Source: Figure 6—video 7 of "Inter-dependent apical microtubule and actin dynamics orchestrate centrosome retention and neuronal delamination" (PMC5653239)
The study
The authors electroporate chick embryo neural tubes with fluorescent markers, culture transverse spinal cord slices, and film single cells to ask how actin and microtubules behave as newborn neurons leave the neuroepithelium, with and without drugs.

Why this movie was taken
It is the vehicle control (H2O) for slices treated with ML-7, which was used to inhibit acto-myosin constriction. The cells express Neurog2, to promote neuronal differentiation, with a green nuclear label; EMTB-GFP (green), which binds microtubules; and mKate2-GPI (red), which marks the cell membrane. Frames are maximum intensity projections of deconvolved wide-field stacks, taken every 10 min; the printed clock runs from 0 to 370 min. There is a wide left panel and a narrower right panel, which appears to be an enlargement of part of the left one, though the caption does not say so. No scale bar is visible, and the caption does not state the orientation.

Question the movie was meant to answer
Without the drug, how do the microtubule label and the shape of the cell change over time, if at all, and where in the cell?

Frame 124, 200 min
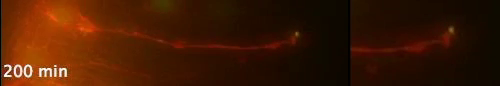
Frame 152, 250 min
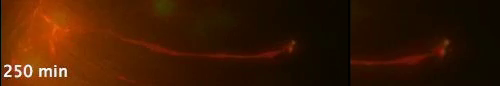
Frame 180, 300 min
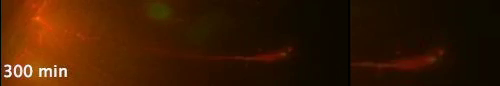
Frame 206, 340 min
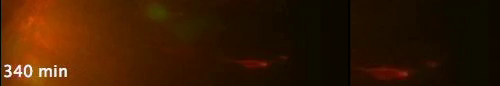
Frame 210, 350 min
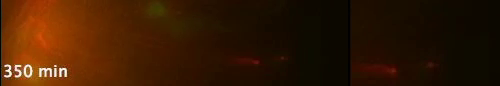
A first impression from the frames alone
EMTB-rich spot may be handed from outer tip to shaft end as two spots exchanging strength, before separation. From about 150 to 230 min one mixed-hue spot sits at the outermost tip. At 240-260 min two pale points lie side by side, although the inner one at 240-250 min is close to the hue of membrane alone. By 290 min a single compact EMTB-rich spot caps the shaft end and the outer point is faint. One spot fading as another strengthens is not the same as one spot sliding. It could be separation of the two centrioles, new microtubule organisation below the cut site, or one object turning in depth. Newborn neurons here are known to keep the centrosome, so the spot changing sides before the cut could be a step that protects it.

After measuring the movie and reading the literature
Microtubule patch stretches, then ends on neuron side
In one newborn nerve cell, the microtubule-rich patch at the tip stretches for about half an hour before the tip is cut off and briefly caps the part the cell keeps, but the movie cannot show that it was handed over as two spots.

A newborn spinal neuron cuts off its apical tip and keeps its centrosome. The first reader saw one microtubule-rich spot at the tip become two pale spots and then one on the shaft end, and suggested a handover, perhaps by separating centrioles.

What cannot be tested comes first. This movie has no centriole marker, no depth, and one image per 10 min. I cannot say which outer point becomes the shed particle: a third, faint, membrane-coloured point lies further out at 260-280 min. If that is the particle, nothing crossed the cut.

The start and end states are real. EMTB sits at the outermost bright point to about 230 min and caps the shaft end at 290. The 'two EMTB spots' are only partly real. Nothing is labelled blue, yet both spots appear in blue, so compression pales small bright red objects. With colour alone, the inner point at 240-250 is not distinguishable from membrane; it gains EMTB at 260 (0.38). At 260 the EMTB profile is continuous. Simulated foci 8 px apart would have shown a dip (0.21-0.48; measured -0.35). At 270 the points are too close to test, and at 280 a dip of 0.19 permits two foci. So one of three intermediate images rejects two foci.

Other measurements count against a simple slide. The inner share rises from 0.18 to 0.84 over 240-290 but pauses at 270; total EMTB falls at 240-250 and recovers at 260; and at 320-330 the weak remaining green is at the outer particle.

In the two sibling EMTB and membrane movies, a clear two-spot handover appears in 0 of 2, though fig4-video3 has an ambiguous second point in 2 of 9 time points. EMTB is clearly on the retained end in 1 of 2, and unresolved in the other.

The paper prints this cell. Fig 6D' shows green at the tip at 3h30 and on the withdrawing process at 4h50, with a red particle outside. Its model (Fig 10) has the microtubule condensation persisting at the retained side while apical and ciliary membrane are shed, then disappearing. What remains beyond the paper is a 20-30 min elongated stage in one cell.

I favour an ordinary shape change of the condensed patch at the abscission site (about 75%), undecided between staying at the cut (40%) and crossing it (35%). Rotation in projection or local reassembly remain possible; centriole separation has no support. A role in protecting the centrosome is untested.

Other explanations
1. Ring seen edge-on or turning in projection: about 15% as the whole story, possible contributor. For: pair roughly across the shaft at 240-260; 1.2-2.0 um lies between the 2.57 um wheel and 0.89 um condensed ring. Against: it does not by itself explain two points that part to about 3 um by 330 min. Untested: no z data.
2. True handover by new assembly at the shaft end: about 10%. For: 280 min dip 0.19; unsteady total EMTB. Against: no dip at 260.
3. Two separating centrioles: under 5%. No marker. In the sampled frames of the two PACT+membrane movies one centrosome follows the tracked cell; fig8-video2 has a second, dimmer apical red spot from about 140 min, possibly a neighbour.
4. Pure display artefact: rejected for the 290 spot (0.61 against shaft 0.03); accepted for the inner point at 240-250 and much of the paleness at 300-330.
5. A little EMTB shed with the particle: about 20%, as an addition to any of these. For: 0.33 and 0.24 at 320-330. Against: about zero at 300-310 and from 340; 0 of 1 clearly measured particle elsewhere.

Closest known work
Nearest: PMC5653239 (opened; passages and Figs 4, 6, 8, 10). Same cell, same start and end states, same model. Left over: only the 20-30 min elongated intermediate, seen in 1 cell.
PMC7252506 (opened, passages): most ciliary membrane shed, short Arl13b+ particle with axoneme retained in 46 of 51 cells; same retain-and-shed logic, different marker, no EMTB.
PMC8995095 (opened, passages): actin and microtubules in lateral endfoot protrusions; not this event.
PMC4066580 (Das and Storey 2014): not available; known only through the source's citations.
PMC5945229, PMC7892903: search openings only, not opened.

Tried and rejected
Green/red ratio as an EMTB measure: red controls reach 0.30-0.43 and the spots show in blue. My first reading from green alone that both spots are strongly EMTB-positive at 300-330: withdrawn. Conserved total as proof of one object: fails (two-spot totals 1014-2771; chroma totals 105-208). My earlier claims of a continuous plateau throughout 260-280, of a shift across the cut as established, of '0 of 2' without ambiguity and of EMTB retained in '2 of 2': narrowed after checks. A first version of the simulation returned nothing; the rerun worked. JPEG only approximates the movie's codec.

